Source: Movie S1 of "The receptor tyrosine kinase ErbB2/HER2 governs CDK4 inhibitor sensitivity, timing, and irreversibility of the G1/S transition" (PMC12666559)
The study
The authors use live imaging of a FUCCI cell cycle reporter in human breast cancer cell lines to study how the receptor ErbB2/HER2 and CDK4 take part in the G1/S transition. Serum-starved cells are stimulated with heregulin (HRG), a ligand that activates ErbB2 through ErbB3, and inhibitors are added later.

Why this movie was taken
It belongs to the choice of inhibitor dose. MCF-7 cells stably expressing FUCCI received 10 nM HRG, then 500 nM CDK4 inhibitor 12 h later; the main experiments use 250 nM. Reporters: PIP-tag-mNeonGreen (apparently green) and mScarlet-hGeminin (apparently magenta); the display colours are inferred. The paper scores PIP-tag alone as G1, hGem alone as S, and both together as G2/M (overlap would look white). Single panel, 20x widefield, one image every 20 min. The printed clock runs from 12:00 to 72:00, apparently hours:minutes after HRG, so the movie starts around drug addition. Scale bar 100 µm.

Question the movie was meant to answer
How do the cells and their reporter signals behave over time at this inhibitor concentration?

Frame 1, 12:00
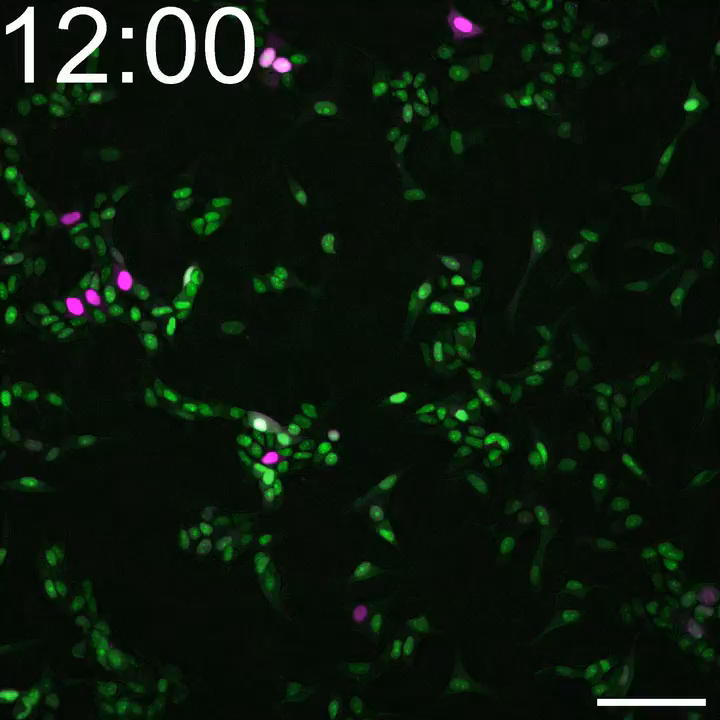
These MCF-7 breast cancer cells are deciding whether to leave G1. Heregulin binds ErbB3, which pairs with ErbB2; from other work, the resulting ERK and AKT signalling raises cyclin D, and cyclin D-CDK4 phosphorylates Rb, freeing E2F to switch on S-phase genes. The reporters read the outcome through protein destruction. PIP-tag is degraded by CRL4-Cdt2 when it meets PCNA on replicating DNA, so it is lost in S phase and returns in G2. Geminin is degraded by APC/C-Cdh1 in G1 and builds up once that ligase is turned off near S-phase entry.

Twelve hours after heregulin, the population is still overwhelmingly in G1: most nuclei carry PIP-tag alone, as expected after serum starvation, although the reporter cannot separate quiescent G0 cells from cells advancing through G1. Roughly ten nuclei hold strong or moderate Geminin with little PIP-tag, so a small minority is in S phase, while a few with both signals, including an adjacent pair, score as G2/M. Cells sit in loose islands or alone, some drawn out into long processes.

CDK4 inhibition now tests whether the G1 majority still needs the kinase. If so, few new Geminin-positive cells should appear, while those already replicating should probably finish their cycle.

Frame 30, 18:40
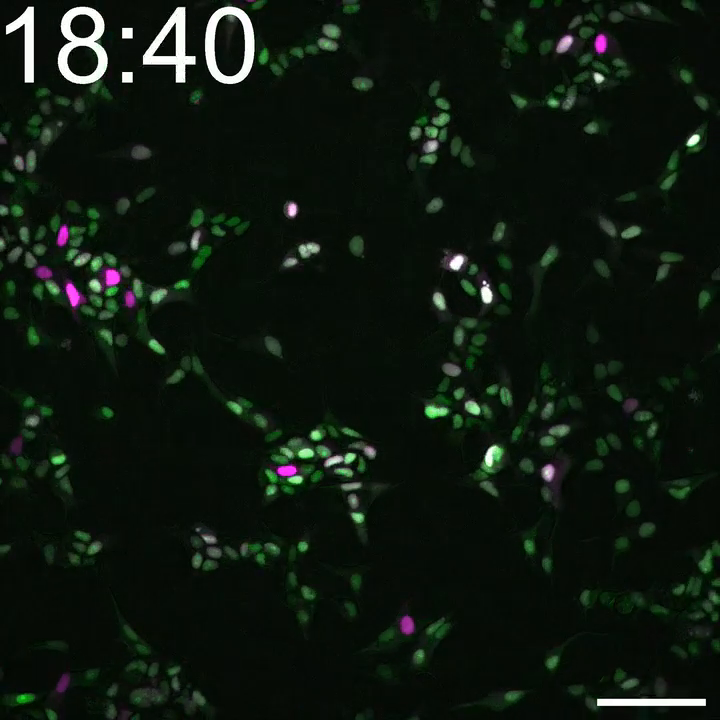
Geminin is building up across many cells that still hold PIP-tag, so drug addition has not frozen the population in a simple G1 state. PIP-tag-dominant nuclei fall from about 270 to about 70 of roughly 300 as they gain Geminin, island after island. The paper's rule would score these cells as G2/M, but most appear to get there without passing through a PIP-tag-negative stage, and under seven hours is short for a whole S phase. Perhaps APC/C-Cdh1 is weakening without replication starting: in other cells lacking CDK4/6 activity, it is inactivated before Rb (PMC7576148). A general rise in reporter expression could look similar.

Cells that had already committed can still divide. At the top, a Geminin-rich cell rounds by 12:20 and splits at 13:00 into two bodies that lose Geminin and spread as pale PIP-tag-positive cells. In the left island, another rounds from about 15:00 and is gone by 16:20 without leaving a remnant, probably also through mitosis, though its daughters are not resolved. A few cells seem to enter S phase: dim Geminin-only nuclei emerge in the left island and one brightens near the top right, so CDK4 inhibition is not an immediate, complete block.

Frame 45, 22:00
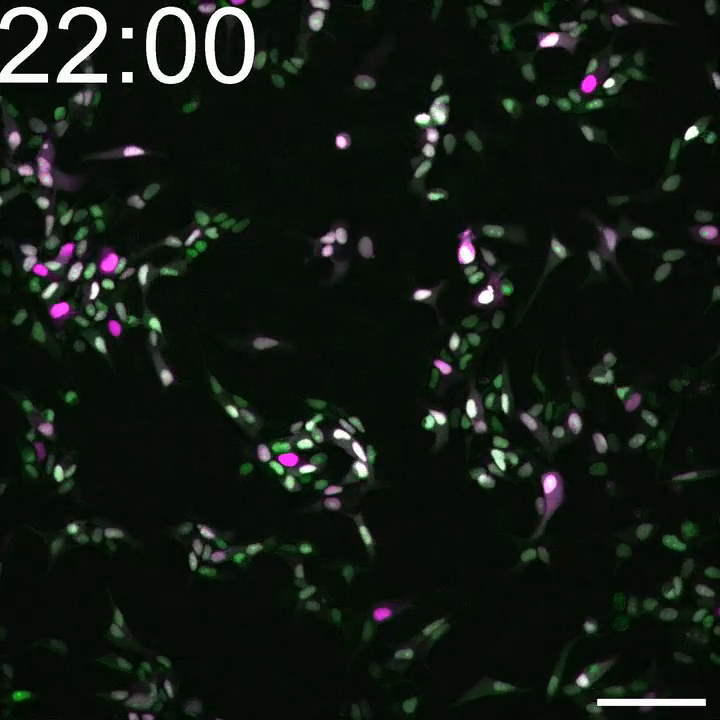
Geminin keeps accumulating in cells that still hold PIP-tag, without a matching wave of replication or division: by 22:00 about nine in ten nuclei carry both reporters. In the top-centre and central islands, individual cells gain Geminin strongly while neighbours stay mainly PIP-tag-positive. That unevenness makes display scaling a weaker explanation, though cells may differ in reporter expression. In several of the brightest cells, Geminin also fills the cell body, probably because the reporter exceeds what the nucleus retains.

S-phase entry remains rare. The five Geminin-only nuclei in the left island persist throughout, consistent with an S phase lasting many hours, and the total stays near ten. Above the lower-right group, one double-positive nucleus becomes more Geminin-dominant, perhaps losing PIP-tag as replication starts.

The islands remain motile: the central one opens a gap as nuclei align along its edge. Heregulin drives migration in breast cancer cells in other work, so this arm of signalling probably continues despite CDK4 inhibition. A lone double-positive cell also shifts roughly 80 µm, but it has been round and without processes since about 16:20, so it is probably drifting loosely attached rather than crawling, and may be in trouble.

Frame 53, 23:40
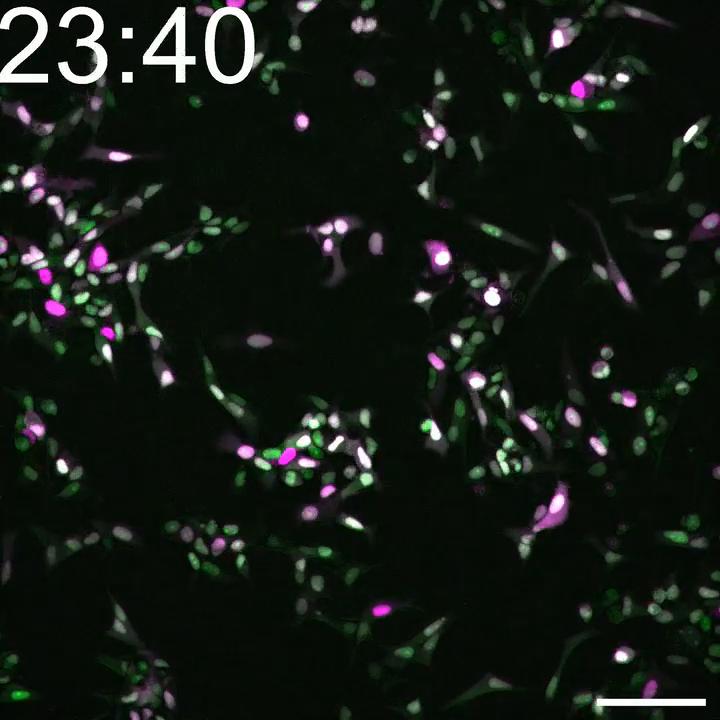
Most cells remain in the mixed PIP-tag/Geminin state, and these 100 minutes bring no wave of S-phase entry. In the left island, four of the five Geminin-only nuclei persist. The fifth can no longer be picked out after about 23:00, and a paler, double-positive nucleus lies near its place. It may have finished replication and regained PIP-tag as CRL4-Cdt2 activity fell, although crowding makes its identity uncertain.

In the lower-right group, one double-positive cell moves upward and rounds by 23:20, trailing a thin process. This could be mitotic preparation or retraction during migration, since it has not divided. Nearby, a small, round PIP-tag-positive cell beside the brightest double-positive cell turns grainy and fades to a faint outline by 23:40, probably through death; one such loss cannot be attributed to the inhibitor.

Movement continues: the Geminin-filled cell ruffles and shifts, and the central island's gap narrows. The lone round cell near the top moves about 40 µm, but without processes this looks like drift of a poorly attached cell, not migration.

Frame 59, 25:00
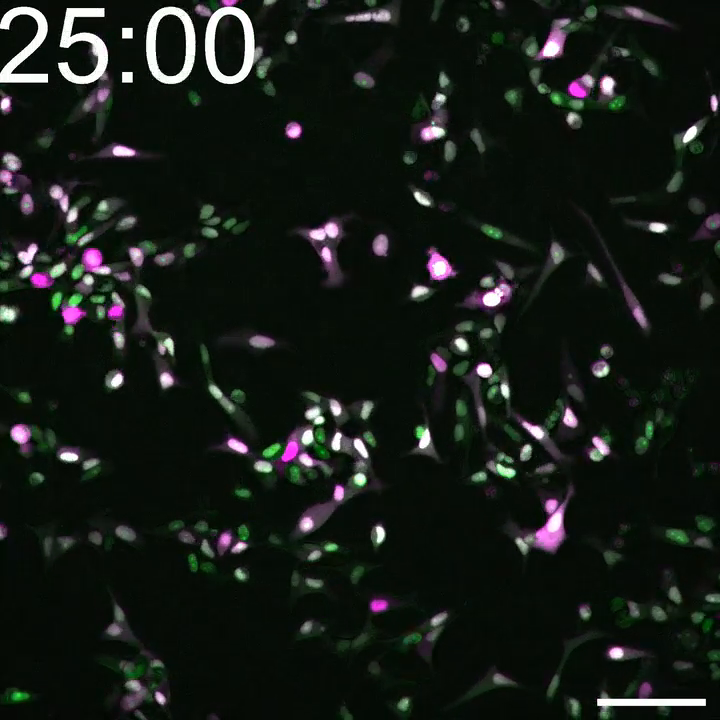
The CDK4-inhibited population still holds a split state, with most cells carrying both reporters and only a few replicating; these 80 minutes add no clear wave of S-phase entry and no resolved division. The four Geminin-only nuclei in the left island all persist. The largest becomes a smooth, rounder body and its PIP-tag signal edges up while Geminin stays high, perhaps an approach to mitosis. Geminin in another spreads into a ragged outline by 25:00 with PIP-tag still low, so a change in cell shape or reporter overflow is as likely there.

Cells are also being lost, and the live count begins to fall, from about 310 to about 290 nuclei. At the outer edge of the lower-right group, PIP-tag-positive nuclei break into faint grains from about 24:00, and a Geminin-rich neighbour disappears by 24:40, leaving specks. Death is likely, though detachment could contribute and the drug's role is unknown.

Migration continues: below the left island, a double-positive cell pulls away roughly 25 µm and rounds without dividing.

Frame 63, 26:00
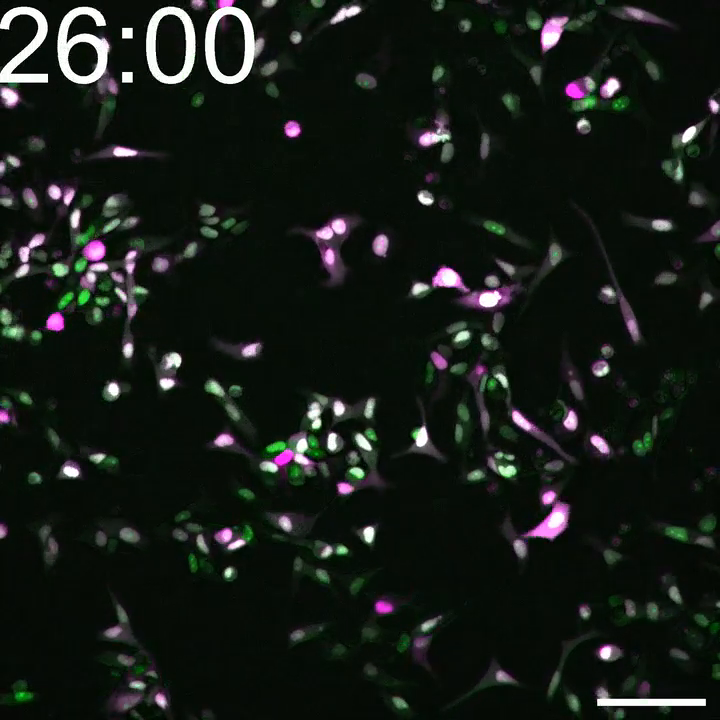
The replicating minority shrinks: two of the four Geminin-only cells in the left island lose nearly all their signal between 25:20 and 25:40. The right-hand one pales and rounds first, while the other stays bright until it vanishes, and only faint Geminin specks remain near each. APC/C destroys Geminin at the end of mitosis, but that should leave PIP-tag-positive daughters, and none appear. Death or detachment therefore fits better than division.

Of the remaining two, the ragged cell has compacted and shifted outward. The largest stays a smooth round body and is slowly regaining some PIP-tag, as expected if it is leaving S phase. New Geminin-only nuclei are not clearly replacing those lost, consistent with limited S-phase entry under CDK4 inhibition, while most cells remain mixed.

Loss is not confined to this island: live nuclei drop to about 280 as small, Geminin-tinged remnants accumulate elsewhere.

Migration machinery stays active: below the central island, a double-positive cell moves about 20 µm, and the spindle-shaped cell above it retracts and shortens.

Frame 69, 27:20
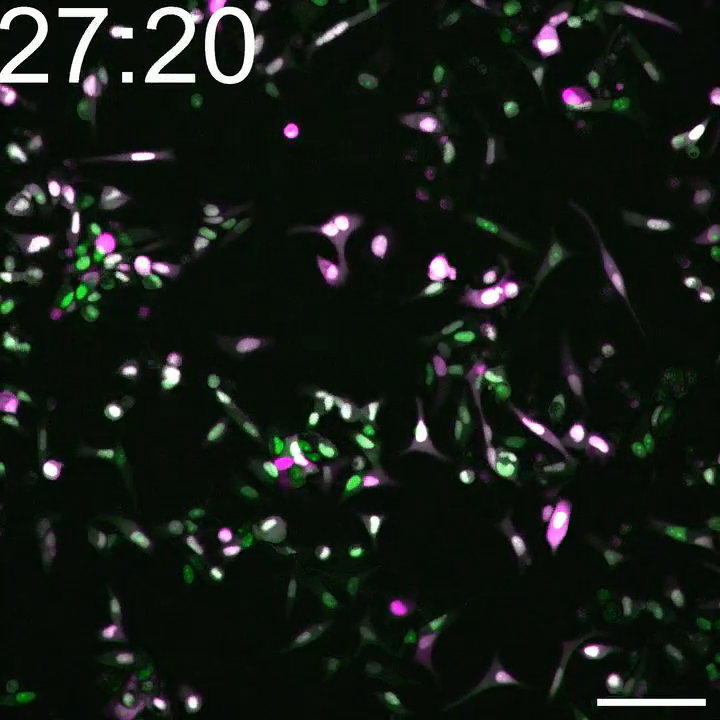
Cell death is becoming a population-wide event. Between 25:40 and 27:20, bright double-positive cells in several places, many already rounded, lose nearly all of both reporters within one 20-minute interval and leave a small, dim, Geminin-tinged body; one such cell near the top centre vanishes by 26:40. Rupture of the plasma membrane would release soluble reporter this abruptly, faster than either ligase is likely to remove both. Live nuclei are down from about 310 at 23:40 to 270. The remnants would mimic S phase under the paper's rule.

In the left island, the ragged Geminin-only cell dies the same way, holding its signal to 26:40 and collapsing by 27:00, so the approach to mitosis I considered for it now looks unlikely. The last of the original five stays a bright round disc with partly regained PIP-tag, which fits late G2 or mitosis. A bright cell at the upper edge of the right-hand group develops an irregular, blebbed outline, either early apoptosis or active cortical contraction.

Most survivors stay double-positive. Beside the left island, a stretched pair of cells retracts apart, so contractility persists under CDK4 inhibition.

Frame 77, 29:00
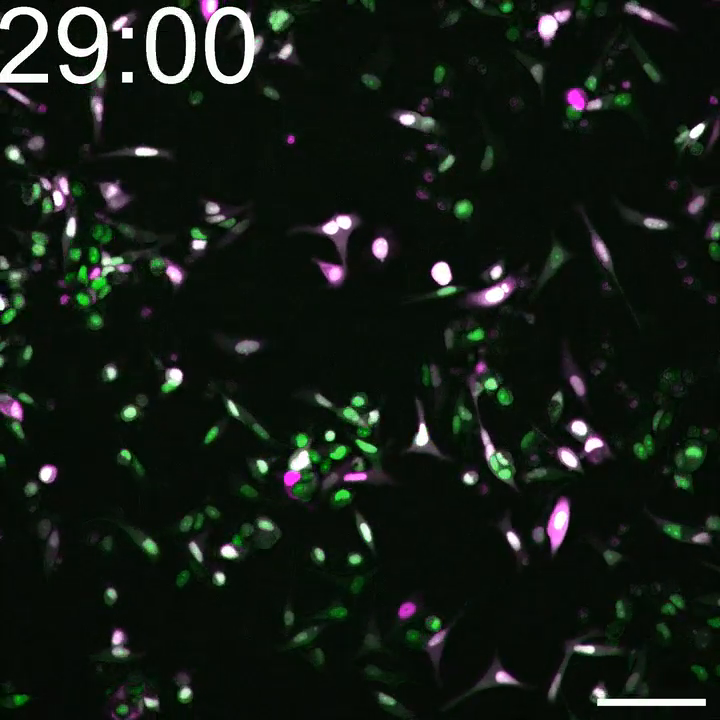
The double-positive state is proving reversible. In the left and central islands and among scattered cells between them, many nuclei carrying both reporters become PIP-tag-dominant as Geminin falls. CDK4 inhibition may be letting APC/C-Cdh1 regain activity, or lowering E2F-driven expression; in other cells without CDK4/6 activity, APC/C-Cdh1 inactivation stays reversible until Rb is inactivated (PMC7576148). With no matching wave of divisions, this looks like slipping back toward G1, and it weakens the G2/M reading.

The last Geminin-only cell of the original five in the left island does appear to divide. Round for hours, with PIP-tag partly regained, it loses almost all Geminin at 28:00, leaving two small bodies side by side and, by 29:00, two touching PIP-tag-positive lobes. That fits mitotic exit after a prolonged mitosis, though one bilobed nucleus is possible. S-phase entry has not stopped entirely: at the central island's right edge, an elongated nucleus loses PIP-tag while keeping Geminin.

Death continues, with live nuclei near 260: the lone round cell near the top collapses to a Geminin-tinged remnant by 27:40. The blebbed cell in the right-hand group becomes smooth and round but stays undivided. Nearby, a PIP-tag-positive spindle cell rounds within 20 minutes; without Geminin, retraction is likelier than mitosis.

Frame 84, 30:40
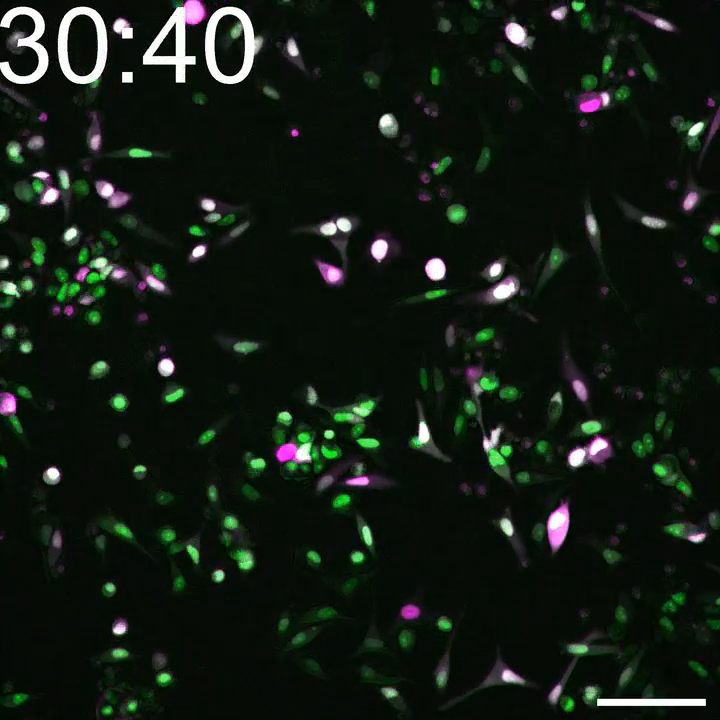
The slide back toward a G1-like state is spreading and looks like active Geminin destruction. The spindle-shaped cell above the left island loses about 60% of its Geminin between 29:00 and 30:40 while PIP-tag barely changes, without rounding or dividing, and cells between the left and central islands and in the lower-left group change similarly. Stable mScarlet would not fade that fast if synthesis merely stopped, so APC/C-Cdh1 has probably been reactivated. In other work, Emi1, an E2F target, and CDK2 restrain Cdh1; after about 18 hours without CDK4 activity, that restraint may be failing.

Geminin-only nuclei at the central island, near the bottom centre and near the top right keep their signal, which argues against a general dimming. They have probably kept APC/C-Cdh1 off and remain in S phase or G2, and no clear new entrants join them. Other double-positive cells do not revert but die, collapsing into dim, Geminin-tinged remnants.

Near the top centre, an elongated double-positive cell rounds by 29:20 but is still undivided at 30:40. With Geminin reduced but still present, detachment or a stalled mitosis is possible.

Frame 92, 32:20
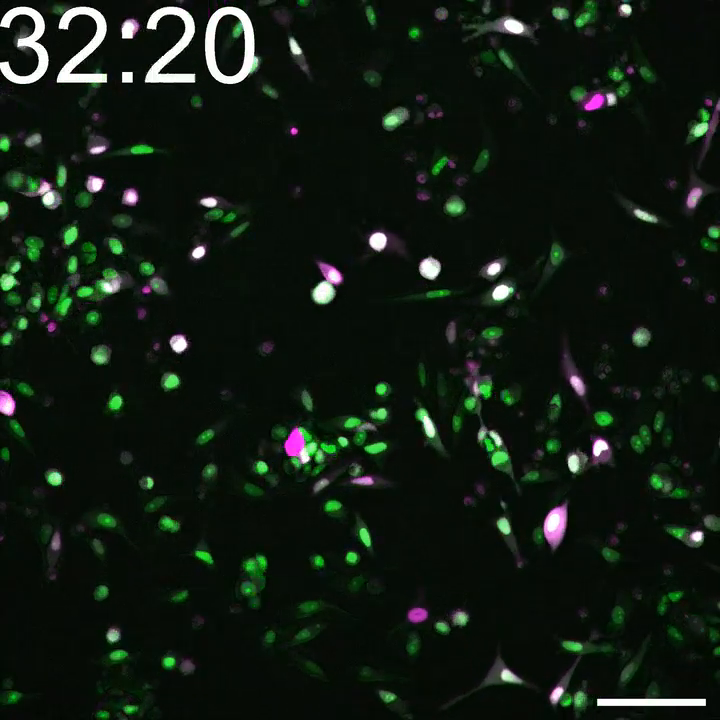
Geminin loss continues without division, so more cells are returning to a G1-like state while CDK4 is inhibited. In the left island, the spindle-shaped cell at the right edge fades from double-positive to weak PIP-tag with little Geminin, and several scattered double-positive cells become PIP-tag-dominant. Geminin-only nuclei in the central island and near the bottom centre and top right persist, so APC/C-Cdh1 reactivation is probably confined to some cells rather than population-wide.

The cell that rounded near the top centre at 29:20 elongates again with less Geminin and no clear daughters, favouring temporary retraction over completed mitosis; mitotic slippage remains possible.

Above the central island, two bright nuclei joined by processes become one large, round, PIP-tag-rich body between 31:20 and 31:40, pulled toward the neighbouring Geminin-rich cell. This was perhaps a binucleate cell contracting. Nearby, a PIP-tag-positive spindle cell collapses by 31:20 into a faint Geminin-tinged remnant, probably through death, strengthening the concern that dying cells can mimic S phase.

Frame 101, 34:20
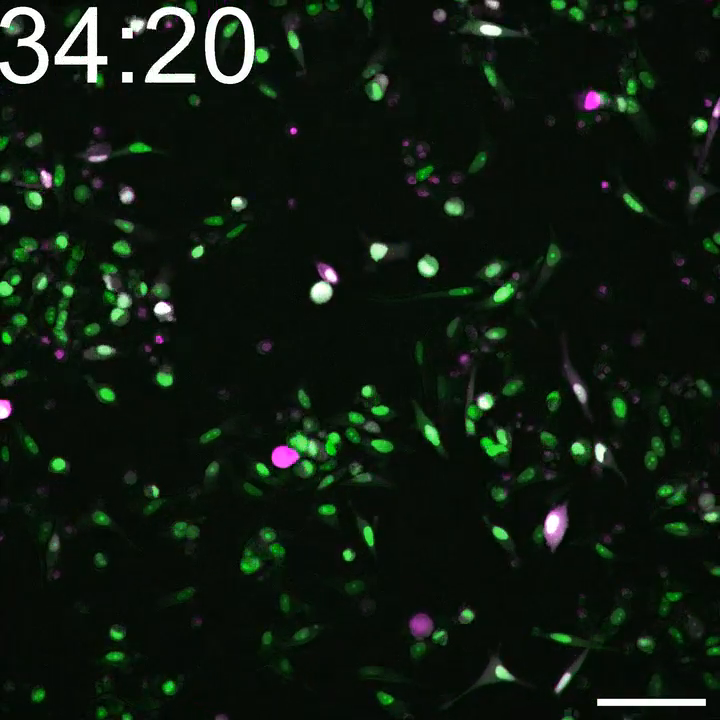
The return toward a G1-like state becomes much broader, so my suggestion that APC/C-Cdh1 reactivation was confined to some cells now looks too narrow: PIP-tag-dominant nuclei outnumber mixed ones, about 130 to 90. The two round cells above the central island, the pair to their right and several spindle cells make the shift, none with recognisable daughters. In survivors across this period Geminin typically halves in about two hours while PIP-tag is held, which fits Geminin destruction. The Geminin-filled cell on the right and the cell beside the large PIP-tag-rich body keep strong Geminin, so uniform dimming is an unlikely sole cause.

Two Geminin-only cells may be entering mitosis. The one in the central island rounds by 32:40 and stays round, while near the bottom centre a compact Geminin-positive nucleus becomes a larger, paler disc at 33:40. Nuclear envelope breakdown would spread Geminin through the rounded cell this way. PIP-tag has returned little, and rounded cells elsewhere have died, so the outcome is open.

Death continues, with live nuclei near 240. A double-positive cell migrates about 35 µm to the left island, while another above that island collapses by 34:00 into a Geminin-tinged remnant.

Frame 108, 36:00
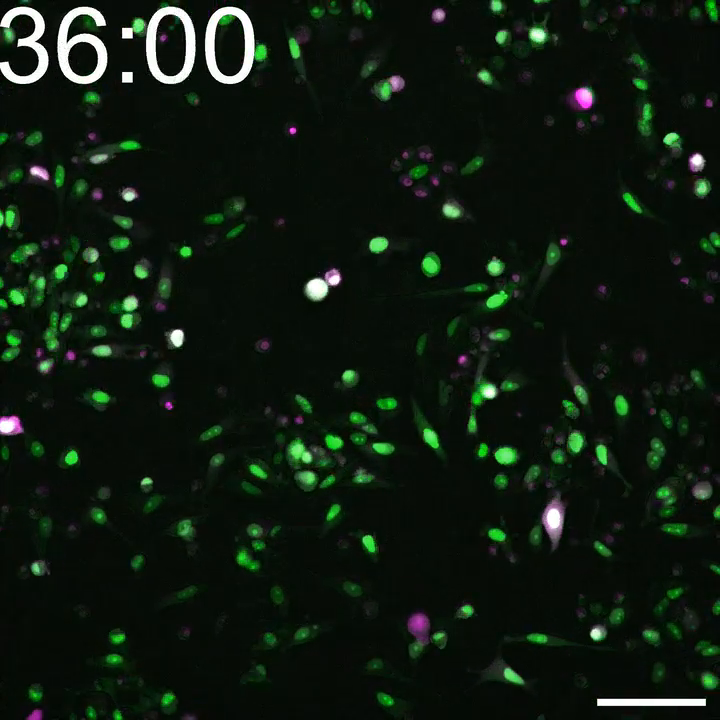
One rounded Geminin-only cell appears to finish mitosis despite CDK4 inhibition. The round cell in the central island holds full brightness at 34:40, having been round for about two hours, then loses most of its Geminin at 35:00. A pale two-part body lies there, and by 36:00 two small, separate PIP-tag-positive bodies do. Geminin destruction as APC/C drives mitotic exit fits this better than death, which elsewhere leaves a single Geminin-tinged remnant. A cell already past G1 when the drug arrived should not need CDK4 to finish, though this one has been very slow. The bottom-centre disc persists without clear PIP-tag. The top-right nucleus, Geminin-only for many hours, now shows both signals, perhaps because replication has ended; overlap with its PIP-tag-positive neighbours could mimic this.

Geminin loss also continues without division: two cells in the right-hand group, the triangular cell at lower right and the bright migrating cell at the top become PIP-tag-dominant, as expected if APC/C-Cdh1 stays active under CDK4 inhibition.

Rounding alone still does not mark mitosis. The lower-right spindle cell and the stretched cell near the right edge both round between 35:20 and 35:40, double-positive but undivided, so mitotic entry, retraction or dying are all possible.

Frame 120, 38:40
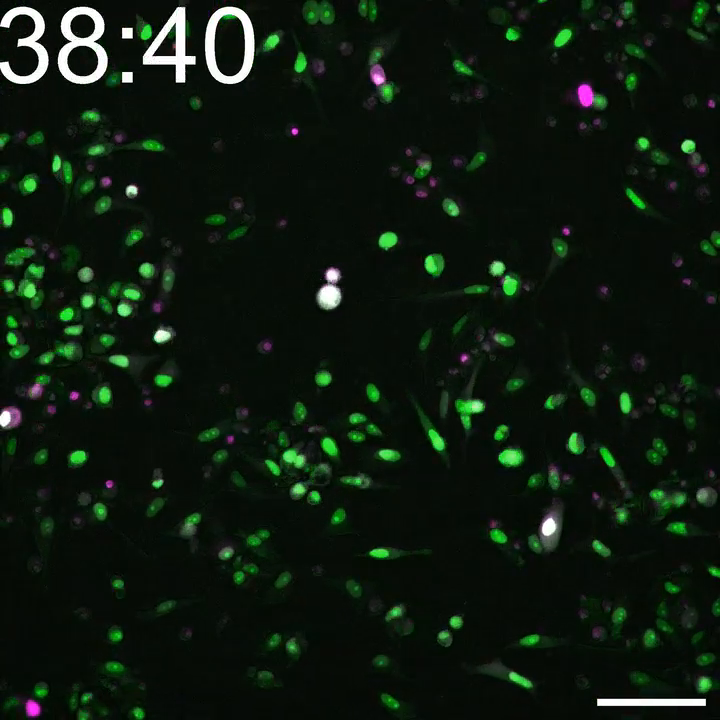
Two opposite fates now separate the rounded cells: those that are Geminin-only can divide, whereas bright double-positive ones die. The bottom-centre Geminin-only disc, round for more than four hours, is replaced at 38:00 by two round bodies of similar size lying side by side, both still holding some Geminin. By 38:40 the signal there is very dim. This is the picture of a late mitosis, with APC/C removing Geminin as the cell splits; the long rounding suggests a slow or delayed mitosis. By contrast, the two double-positive cells that rounded near the lower right and the right edge each collapse within 20 minutes, at 37:40 and 36:40, into one faint Geminin-tinged body, so rounding there preceded death.

The top-right nucleus separates from a PIP-tag-positive neighbour and is again Geminin-only, so overlap had mimicked G2 and my suggestion that replication had ended was probably wrong. It remains the clearest candidate for a prolonged S phase.

Most survivors are PIP-tag-dominant, including further cells in the left island, as expected if APC/C-Cdh1 stays active under CDK4 inhibition. No wave of S-phase entry appears. They still remodel their shape: below the central island, a PIP-tag-positive cell stretches out long processes.

